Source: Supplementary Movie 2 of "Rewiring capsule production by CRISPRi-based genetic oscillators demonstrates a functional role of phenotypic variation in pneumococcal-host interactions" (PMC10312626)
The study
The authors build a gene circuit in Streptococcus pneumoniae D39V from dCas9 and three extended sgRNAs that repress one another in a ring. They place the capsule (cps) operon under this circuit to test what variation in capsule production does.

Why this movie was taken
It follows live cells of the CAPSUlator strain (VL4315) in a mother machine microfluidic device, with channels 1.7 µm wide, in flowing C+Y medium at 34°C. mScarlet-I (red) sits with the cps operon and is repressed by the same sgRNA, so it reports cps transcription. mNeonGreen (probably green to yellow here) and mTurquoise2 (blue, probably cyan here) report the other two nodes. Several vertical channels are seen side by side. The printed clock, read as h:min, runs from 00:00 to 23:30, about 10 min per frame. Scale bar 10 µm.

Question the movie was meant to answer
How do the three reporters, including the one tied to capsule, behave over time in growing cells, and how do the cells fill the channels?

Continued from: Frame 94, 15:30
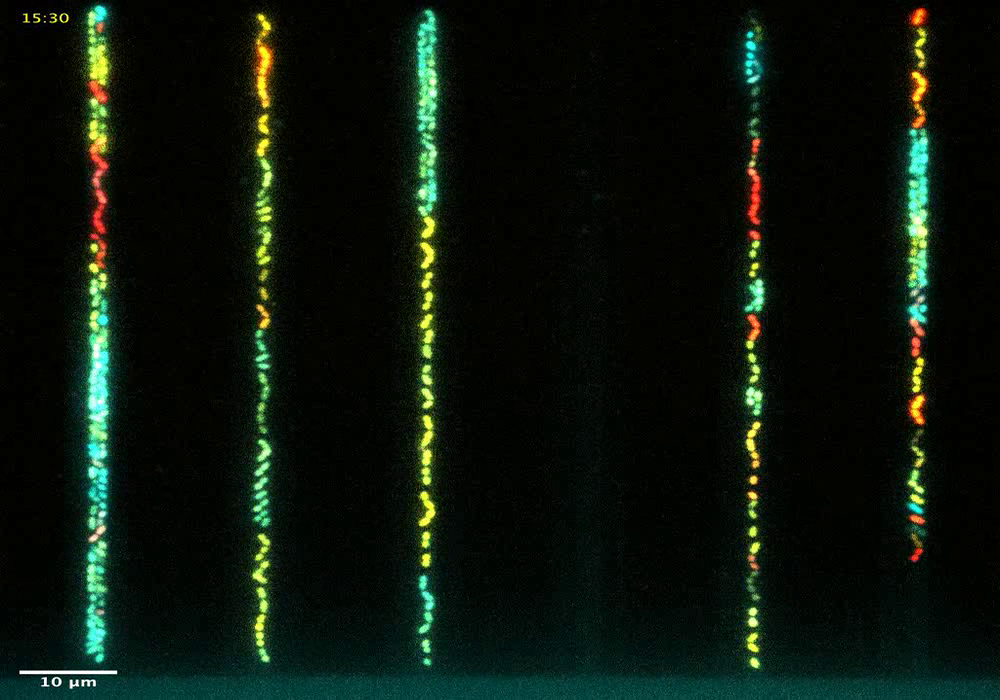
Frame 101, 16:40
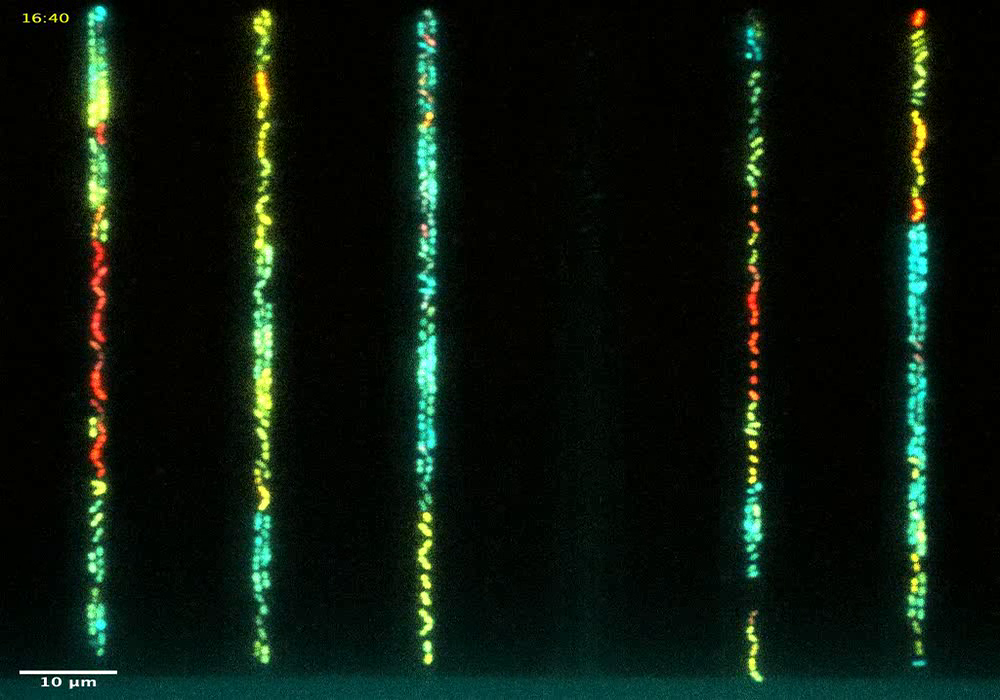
The ring carries most channels one step further, and one deep lineage appears to begin its return to cps transcription. In the channel whose deepest cells had become mTurquoise2-rich, that cluster more than doubles in length and pushes the mNeonGreen-rich file outward. Within it, scattered cells gain faint mScarlet-I from about 16:20. Growth would dilute a stable reporter, so this implies new synthesis, and its patchiness suggests sisters release cps at different times.

In the channel that began mScarlet-I-positive, mixed cells become mTurquoise2-rich as their cluster expands, while mScarlet-I chains nearer the closed end gain mNeonGreen. The alternating-block channel's mScarlet-I run roughly doubles yet stays bright, so cps is probably still transcribed there.

That run also stays single file between wider clusters, whereas a formerly single-file neighbour packs side by side as mTurquoise2 rises. This fits adhesion recovering only after inherited capsule is diluted, although crowding could contribute. Outer cells leave in abrupt batches, and growth then refills the columns.

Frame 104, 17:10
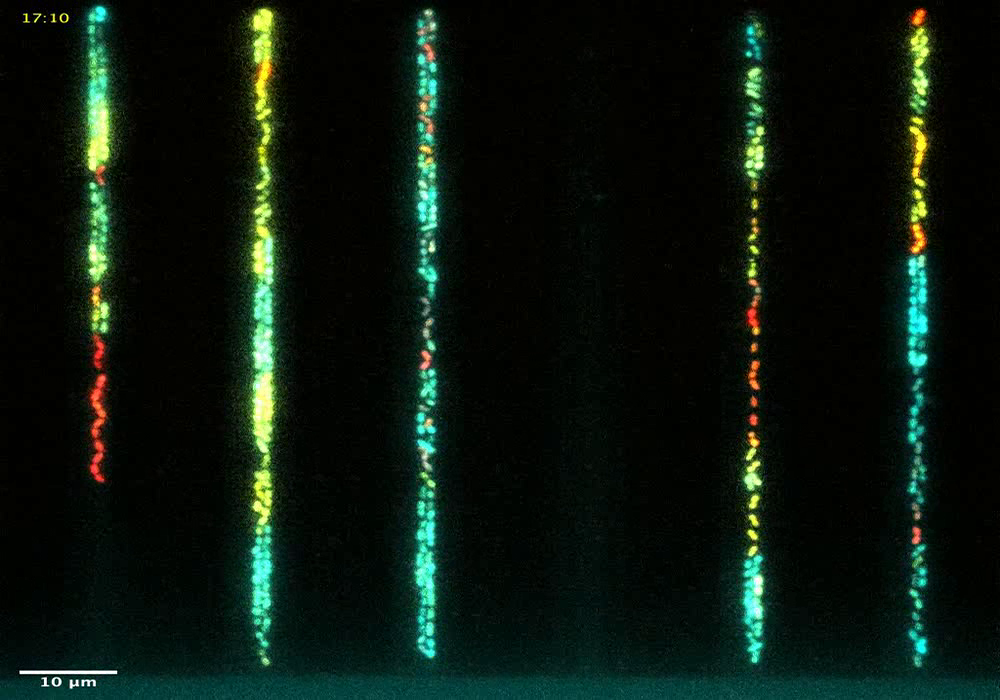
The ring brings more of the mTurquoise2-rich cells toward cps transcription, one by one rather than as a block. In the channel that had just begun this return, the scattered mScarlet-I-positive cells become clearer and more numerous, mostly near the closed end. A faint cell in the mTurquoise2-rich part of the channel that began mScarlet-I-positive also brightens steadily. Rising signal despite growth again points to new synthesis, probably with release times that vary between relatives.

In the short column, the inner part of the mScarlet-I run gains mNeonGreen, consistent with renewed cps repression. Deeper mNeonGreen-rich cells meanwhile pack into a wider cluster.

In the alternating-block channel, outer cells wash out by 16:50, but the surviving mScarlet-I run stays bright and lengthens as it grows. In the first channel, a sudden outward slide by 17:10 loosens the middle of the column, spacing out mTurquoise2-rich cells too. Capsule state therefore cannot be read from spacing alone.

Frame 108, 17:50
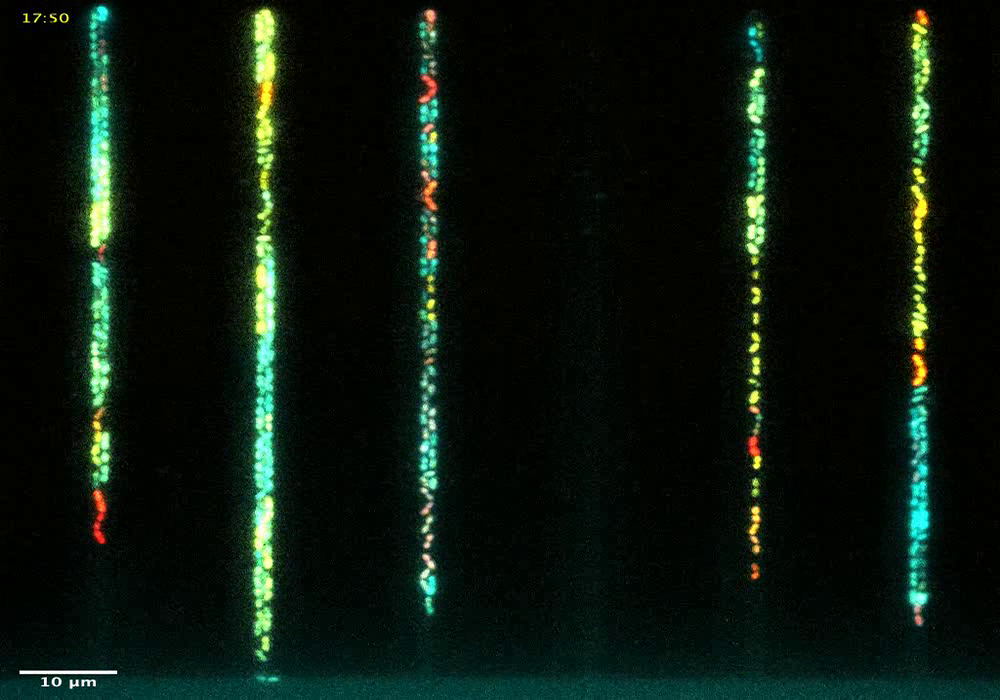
The ring brings more of the mTurquoise2-rich channel into cps transcription. Its scattered mScarlet-I-positive cells brighten into short chains near the closed end, as expected when a derepressed cell passes its state to its daughters, while many cells further out turn pale and mixed. The alternating-block channel may be starting the same step, with a few faintly mScarlet-I-positive cells among its deepest mTurquoise2-rich ones.

In the short column and the channel that began mScarlet-I-positive, single-file mScarlet-I cells become mNeonGreen-rich, leaving small mScarlet-I-bright groups, so re-repression of cps is also staggered. Deeper mNeonGreen-rich cells gain mTurquoise2. In the brightest channel, parallel rows carry different states side by side, favouring inherited phase over local medium.

Two landmarks move about 1.5-fold farther from their closed ends in 40 minutes, suggesting doubling in roughly 65 minutes, which would set the pace of reporter dilution. Outer batches, including much of the alternating-block channel's mScarlet-I run, are lost by 17:30 to washout, not switching.

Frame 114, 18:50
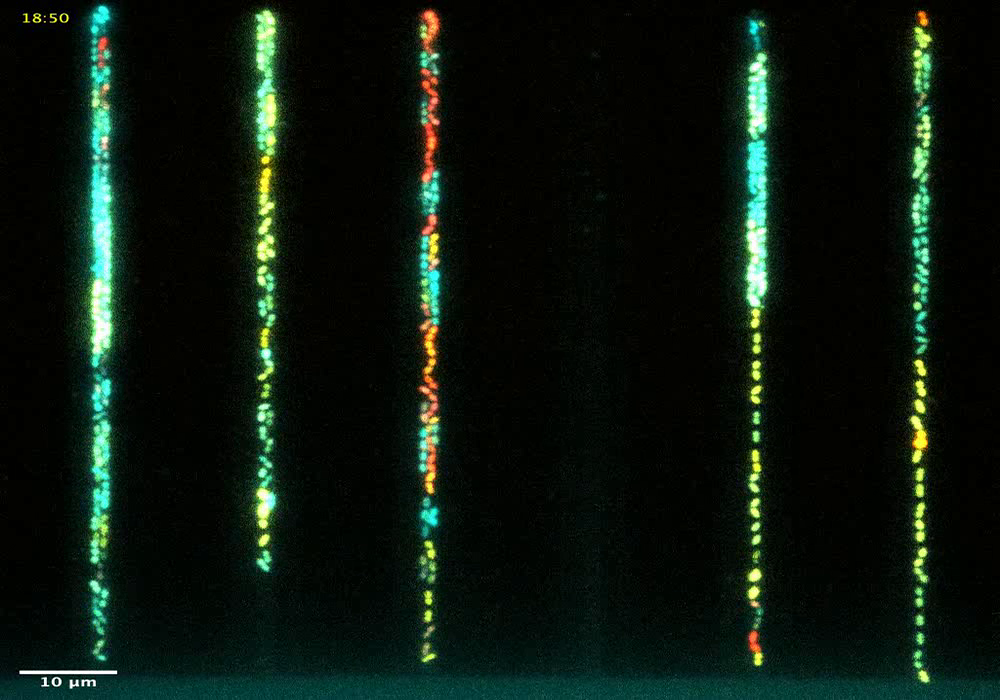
The ring takes much of the returning channel from scattered cps derepression to long mScarlet-I-rich runs. Its bright cells multiply and intensify from the closed end to mid-column, implying continued synthesis as well as inheritance. Some relatives alongside remain mTurquoise2-rich, so release times still vary. In the alternating-block channel, a few deep cells brighten clearly in mScarlet-I while the older mNeonGreen-rich block becomes mTurquoise2-rich. The short column's inner cluster makes that same second step, though its closed-end group still hardly changes.

Landmarks move outward about 1.4-fold in an hour in the alternating-block channel and only about 1.2-fold in the short column, against nearly twofold in the brightest channel. The earlier 65-minute doubling estimate is therefore not general: growth may be slower there, or absorbed as clusters pack tighter.

mScarlet-I-bright outer groups leave two channels by washout. The brightest column loses its outer segment by 18:50 and suddenly loosens, even among mNeonGreen- and mTurquoise2-rich cells, pointing to mechanical release rather than cps switching.

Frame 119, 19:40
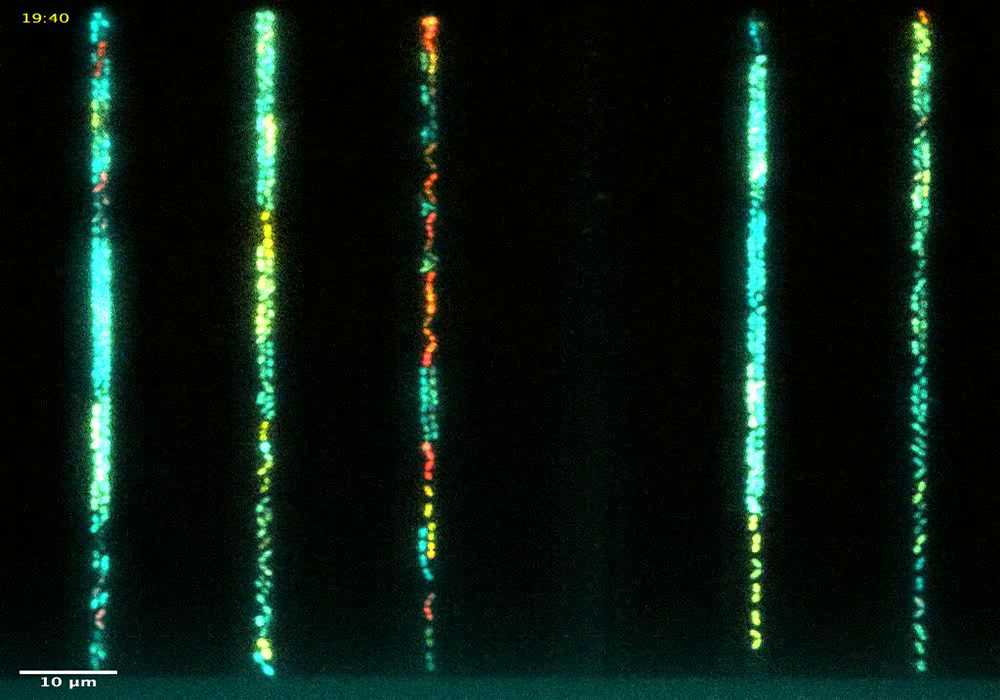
The ring now starts to switch cps off again in the channel that had just returned to it. Near its closed end, cells beside the mScarlet-I-rich tip become mNeonGreen-rich, and the run pushed to mid-column takes on a mixed signal, so the next node is probably being released while inherited mScarlet-I remains. Some relatives between them stay faint, so phases still differ.

Elsewhere mTurquoise2 takes over. The short column's inner cluster completes much of this step while extending about 1.7-fold, partly in one abrupt slide at 19:00, and the brightest channel's deep cells follow. In the alternating-block channel, deep mScarlet-I cells lengthen into a short chain, suggesting inherited derepression.

Washout is directly visible here: an mScarlet-I-positive chain hangs from the short column's exit and bends into the medium flow at 19:00; its mScarlet-I cells are gone by 19:10 and the trailing paler ones by 19:20. In the channel that began mScarlet-I-positive, the mNeonGreen-rich file also leaves, and mTurquoise2-rich cells behind it spread into single file, again showing that spacing does not simply follow capsule state.

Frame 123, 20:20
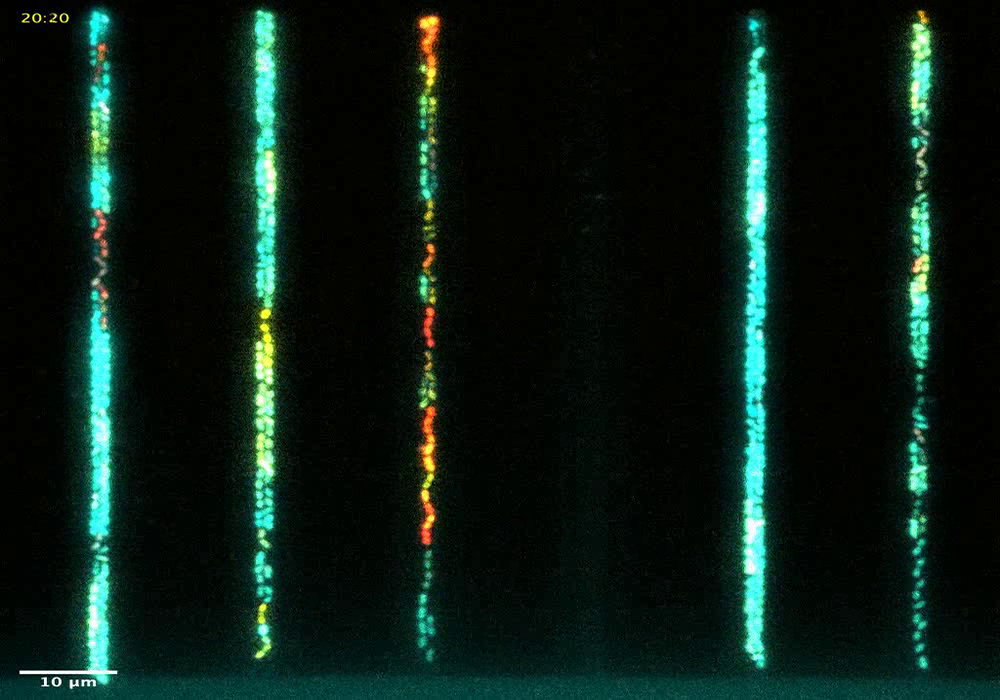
The ring brings a further set of mTurquoise2-rich lineages back toward cps transcription. In the alternating-block channel, a few mScarlet-I-positive cells between the clusters lengthen into chains, with weaker cells among them. In the channel that began mScarlet-I-positive, a faint cell near the closed end is replaced by a pale single-file chain, and a small group further out gains mScarlet-I, so cps may be starting a third period of transcription there. That group still carries strong mNeonGreen while the cells packed around it turn mTurquoise2-rich, so it seems to be re-entering cps transcription before the earlier node has faded, an exception to the tidy order.

In the returning channel, the mid-column mScarlet-I run lengthens steadily, about 1.5-fold in 40 minutes, while some of its cells add mNeonGreen. Doubling near 65 minutes would dilute inherited mScarlet-I slowly, which explains the overlap as the next node is released. This run is a better growth gauge than landmarks, because it and the brightest channel's mNeonGreen-rich block both jump outward after 20:10 as outer cells leave.

mTurquoise2 also rises among the brightest channel's inner cells and fills nearly all of the short column once its mNeonGreen-rich file washes out.

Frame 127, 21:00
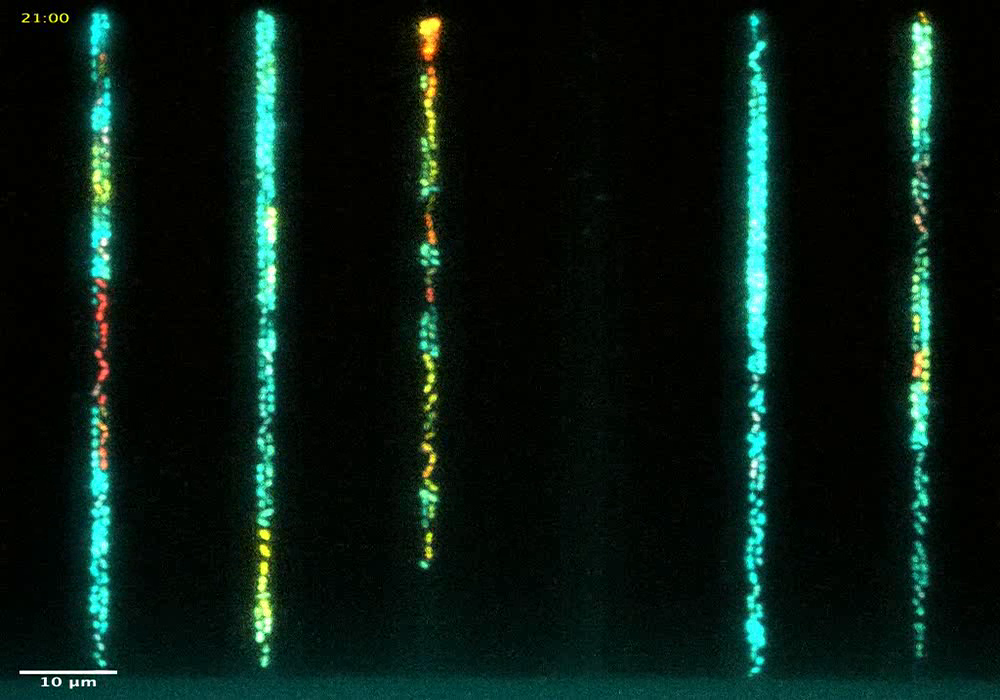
The ring commits more of the alternating-block channel to cps transcription. Its mScarlet-I run lengthens about 1.6-fold in 40 minutes, and pale cells within it brighten despite growth, implying both inherited state and new synthesis. The chain stays narrow, with mTurquoise2-rich relatives beside its outer end. In the channel that began mScarlet-I-positive, the small mScarlet-I group and a cell in the pale chain also brighten, supporting a third period of cps transcription.

The returning channel moves the opposite way. Closed-end mScarlet-I cells take on mNeonGreen, and mixed cells farther out form mNeonGreen-rich files, consistent with re-repression of cps. Its outer mScarlet-I runs disappear by washout instead: the long one by 20:30, and the shorter one between 20:50 and 21:00, swept out with the outer part of the column before growth had carried it to the exit.

The brightest channel's inner cells complete more of the mTurquoise2 step, while its mNeonGreen-rich block slides outward in jumps. The short column loosens toward its exit while still mTurquoise2-rich, which again points to outflow rather than capsule state.

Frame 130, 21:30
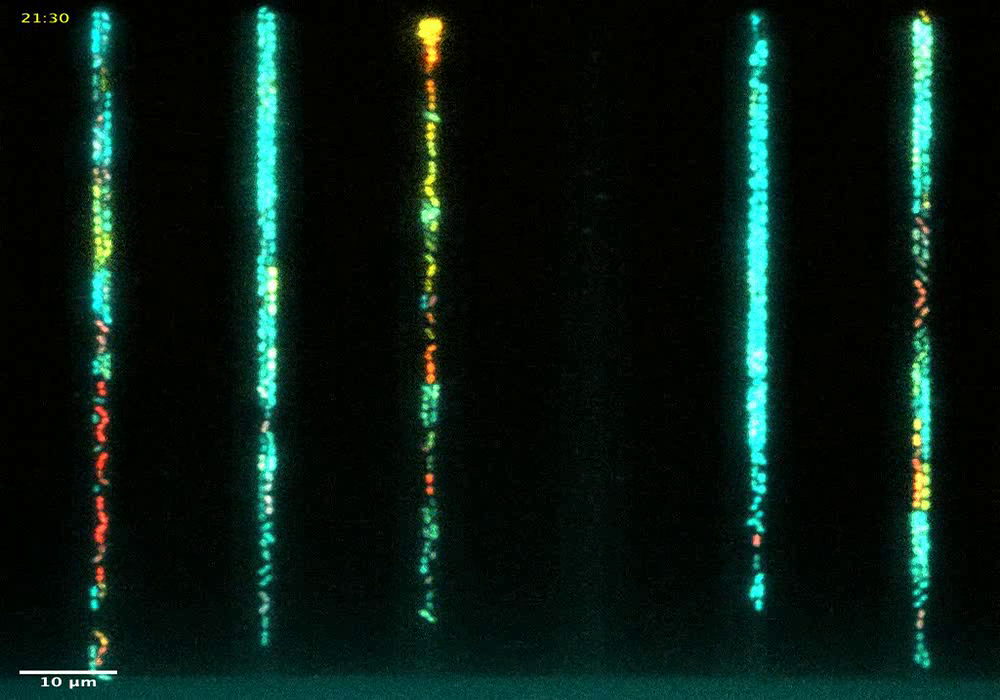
The ring brings more mTurquoise2-rich lineages toward cps transcription. In the channel that began mScarlet-I-positive, the pale single-file chain gains clear mScarlet-I as it lengthens, which growth alone would dilute, further supporting a third period of cps transcription. In the short column a distinct mScarlet-I-positive cell appears among pale cells in the outer part, and in the brightest channel scattered cells turn pale, perhaps the same step starting.

The alternating-block channel's main mScarlet-I run extends about 1.6-fold in 30 minutes. That is too fast for 65-minute doubling alone; gaps open between its short chains as the outer mTurquoise2-rich cells leave, so growth combines with sliding. Inner cells in this channel also gain mScarlet-I.

The returning channel moves the other way: its closed-end cells shift further from mScarlet-I to mNeonGreen, consistent with cps re-repression, while a few mScarlet-I groups ride outward. The mNeonGreen-rich outer files here and in the brightest channel are lost by washout.

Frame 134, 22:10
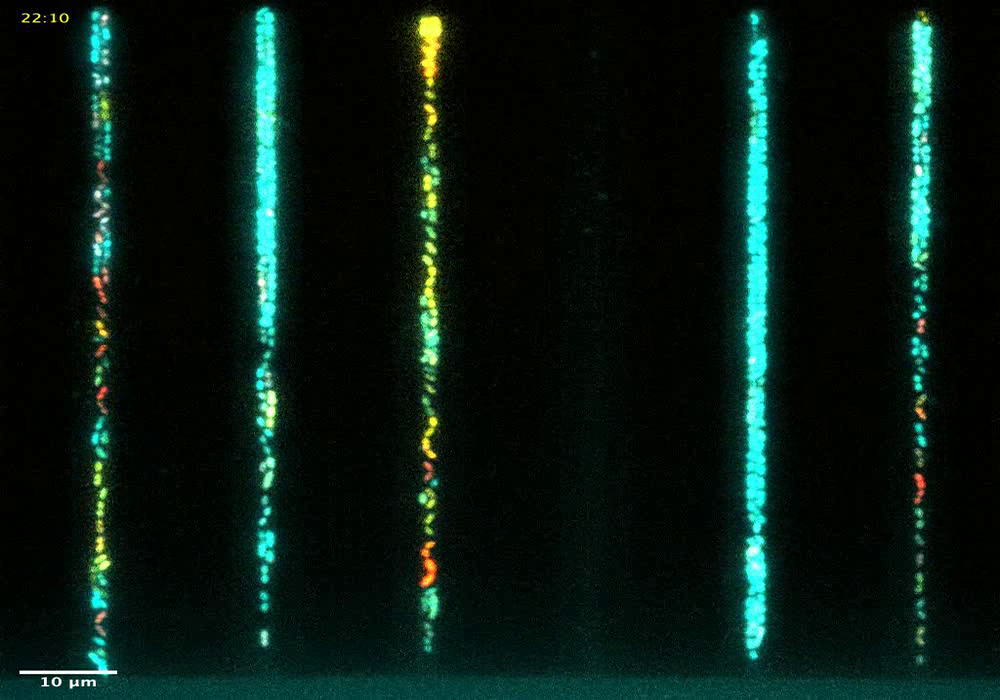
The ring moves more of the alternating-block channel's inner cells toward cps transcription. Pale cells that had begun to gain mScarlet-I become short positive chains between mTurquoise2-rich relatives, which growth alone would dilute. Its older mScarlet-I run washes out in batches, the last by 22:10, so capsule transcription there restarts in deeper descendants as the previous cohort leaves. An mNeonGreen-rich block then slides from side-by-side packing into single file without changing reporter state, so that loosening is probably mechanical.

In the returning channel, closed-end cells gain more mNeonGreen, continuing cps re-repression. A bright mScarlet-I group there moves about 1.6-fold farther from the closed end in fairly steady steps, fitting doubling near one hour.

Washout limits what can be followed elsewhere. The short column's single mScarlet-I cell is lost by 21:50, leaving a tightly packed, mTurquoise2-rich column. In the channel that began mScarlet-I-positive, the mixed group leaves abruptly by 22:10, breaking up the third-round mScarlet-I chain, though a few positive cells remain.

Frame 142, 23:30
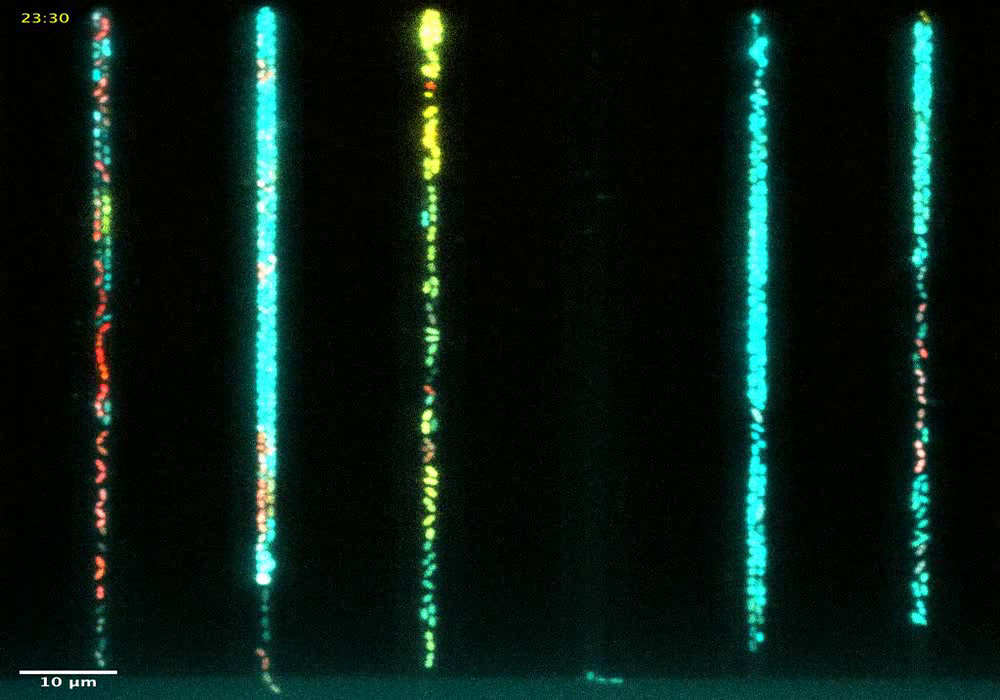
The ring ends the movie with cps being derepressed in several lineages, still out of step. In the alternating-block channel, the mNeonGreen-rich block washes out by 22:30 and inner descendants fill most of the column with mScarlet-I-positive chains. One run brightens while moving about 1.5-fold outward in 50 minutes, so synthesis outpaces dilution. In the channel that began mScarlet-I-positive, older positive cells leave, but a pale third-round chain forms deeper in.

In the brightest channel, mTurquoise2-rich cells gain mScarlet-I from about 22:40 yet stay packed in two rows. Capsule probably lags its transcription, or jamming holds them. The pack's outer edge moves only 1.25-fold in 50 minutes, suggesting slow growth or compaction.

The returning channel's closed end turns almost wholly mNeonGreen-rich, consistent with cps re-repression, though one or two mScarlet-I cells lag. The short column stays mTurquoise2-rich. Overall, cycling persists and states pass to daughters, but spacing alone does not report capsule.

